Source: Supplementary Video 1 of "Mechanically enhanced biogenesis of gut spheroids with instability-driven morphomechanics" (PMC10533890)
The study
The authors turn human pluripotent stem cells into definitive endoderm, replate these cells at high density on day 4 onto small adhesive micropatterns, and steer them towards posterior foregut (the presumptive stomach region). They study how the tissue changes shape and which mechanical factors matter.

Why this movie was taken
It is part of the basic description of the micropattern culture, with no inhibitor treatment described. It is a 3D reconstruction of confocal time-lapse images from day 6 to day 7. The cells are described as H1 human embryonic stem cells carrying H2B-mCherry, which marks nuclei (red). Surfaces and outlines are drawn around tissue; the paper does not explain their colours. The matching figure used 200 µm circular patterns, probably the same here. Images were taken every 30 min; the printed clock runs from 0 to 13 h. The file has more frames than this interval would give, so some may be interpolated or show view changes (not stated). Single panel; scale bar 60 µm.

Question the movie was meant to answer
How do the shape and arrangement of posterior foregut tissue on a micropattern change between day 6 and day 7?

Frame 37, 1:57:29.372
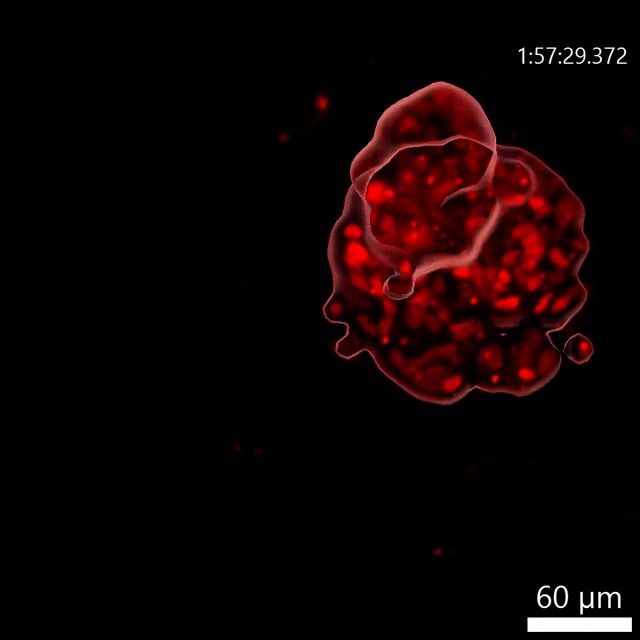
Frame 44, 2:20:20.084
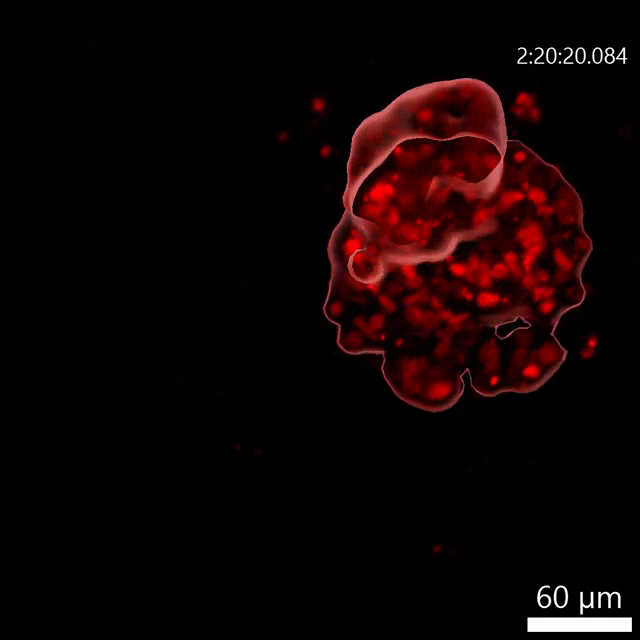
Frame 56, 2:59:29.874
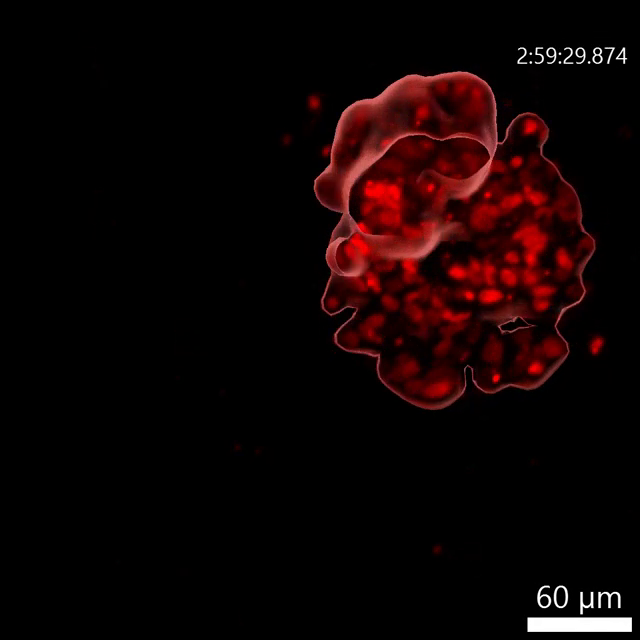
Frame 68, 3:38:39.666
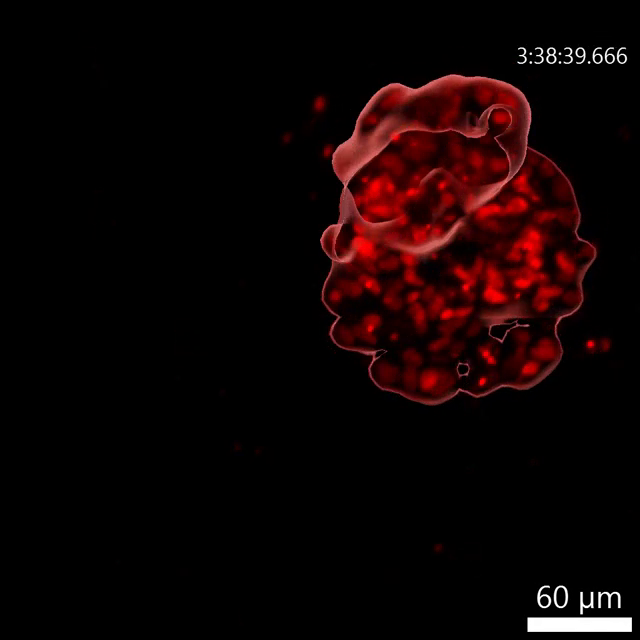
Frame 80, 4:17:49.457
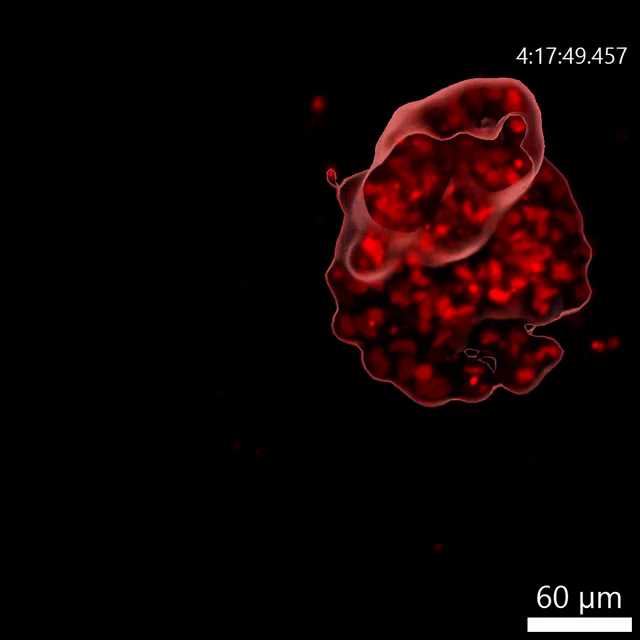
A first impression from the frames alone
Early basal gaps foreshadow where the second lobe will separate from the flat strip. Seen: a gap opens in the lower right of the base by about frames 35-44. Later clefts, pinholes, the trapped gap and the long slit all fall in a narrow band running roughly across the same level. From about frame 179 the curved lower rim of the thick right lobe sits just above this band, with sparse, dim strip nuclei below it. Inference: the line may be a boundary between thick condensing tissue and flat adherent cells that existed hours before the lobes were visible, so gaps opened along it repeatedly instead of at random. It could be a mechanical boundary (a step in thickness concentrates strain) or a difference in adhesion or fate. The notes treat the gaps mostly one at a time.

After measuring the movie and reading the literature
Early gaps did not predict where tissue parts
In one stem-cell gut colony, six of seven early gaps opened 8 to 22 micrometres outside a drop from bright to dim tissue that was already there, but only one of the seven led on to the later slit, and that slit closed again without the tissue parting.

The reader's forecast does not hold. Of 7 early gap events in this one colony, 1 leads on to the later slit, and the slit has closed by 12.7-13 h. Early gaps are not clearly nearer the later rims than random points: 11.3 vs 13.2 µm and 24.5 vs 28.4 µm. The lobe is still joined to the strip at the end, and two new late openings lie inside the strip. Causes cannot be tested here: there is no label for membrane, tension, adhesion or fate, and no second colony; the only other movie is a simulation.

What does hold is narrower. On the lower right, bright tissue drops to a dim margin at the first time point, before any gap. The first pinhole comes at 0.7 h and a larger gap at about 2 h. Six of the 7 early events begin 8-22 µm outside a drop in brightness measured in the same columns. The finder always returns some drop, so this count lacks a negative control. The exception matters: the lasting left gap has no such drop beside it at its start, although one was there in most earlier time points. Other clefts start at the free bottom edge.

The left gap is the best sign of movement. Its top shifts 25 µm upward between tp19 and tp36, while the outer edge below shifts 9 µm, and the shaded mound edge moves upward too. But its trace is broken at tp18 and tp32 and shrinks at tp30, and frame-to-frame changes of gap and mound edge barely correlate (0.20). Shared direction is seen; coupling is not shown.

A compacting mound beside a thin attached margin explains this best, at about 55%. The main rival is the drawn surface losing dim, sparse tissue (about 30%): 5 of 12 events last a single time point, and spaces between nuclei can be as dark as holes. The large left gap is a real absence of nuclei, though cytoplasm might cross it.

The paper treats budding by multilayering and fission at necks. Fig. 1f, above the base, marks the lobe-to-lobe break; Fig. 6 shows thick scratch edges that bud, with no gaps marked. The nearest opened study is of smooth muscle sheets, where holes come first and clusters follow (PMC10008632). This is a weak single-colony example of a known kind. Live membrane or actin imaging of many colonies would decide it.

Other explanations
1. Surface-threshold loss in sparse, dim margin (about 30% as main cause; likely for the pinholes). FOR: the surface seems built from the nuclear signal; un-gapped strip has spots just as dark (5th percentile 4-7 grey levels early); 5 of 12 events last one time point; gaps would collect in a dim margin anyway. AGAINST: the left gap is larger than a nucleus and recurs for about 6 h with a directed shift.
2. Random gaps in a thin margin unrelated to the step (about 10%). FOR: 29-44% of random points lie closer to the rims than the gap median; the drop finder always returns some position, so 6 of 7 has no negative control. AGAINST: upward shift of the left gap.
3. Pre-existing fate or adhesion boundary that sets where the lobe separates (about 5%). FOR: the right step is present at time 0. AGAINST: 1 of 7 early events leads to the slit, the slit closes, the lobe is not separated at 13 h; no marker data.
4. Drift or view change: unlikely after tp10, since a background speck stays within a few px; between tp0 and tp5 a speck shifts about 30 px, so the earliest fixed-frame comparisons are less certain.

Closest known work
PMC10008632 (opened at passages) is nearest: in smooth muscle cell sheets, contractility opens holes, then retraction, tear-off and rounding, modelled as fracture followed by active dewetting. Same: holes, retreating tissue, rounding. Differs: muscle cells, holes come first and start the clusters. Left as new: only the setting (human foregut endoderm on a micropattern), a brightness step present before the gaps on the right, and a slit that closes, all in one colony.
PMC10533890 (source, opened at passages).
PMC7042400 (opened at passages): posterior foregut cells condense into mounds and bud; no gaps discussed in the passages read.
Abstract only, not opened: PMC13469578 (hole formation in MDCK monolayers) and PMC11908352 (active wetting).

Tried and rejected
My first draft said the step precedes the lasting gaps on both sides and that the left gap moves coherently with the rim. Event counting did not support this fully: the lasting left gap lacks a nearby drop at its start, its trace is interrupted, and step-by-step correlations are weak (gap top vs shading 0.20; bottom vs outer edge -0.06; bottom vs shading -0.22; top vs outer edge -0.45). The equal net shift of 43 px for gap top and shading in a check is not evidence, because the shading peak was usually pinned 3 px above the gap by the search window.
The automatic rim traces failed at many time points; the pooled traces used in a check are incomplete and holes are repeated measures, so no p-value is given. Random points had no matching for brightness or position. Dark exterior pixels may enter the strip comparison in a check, mainly late.

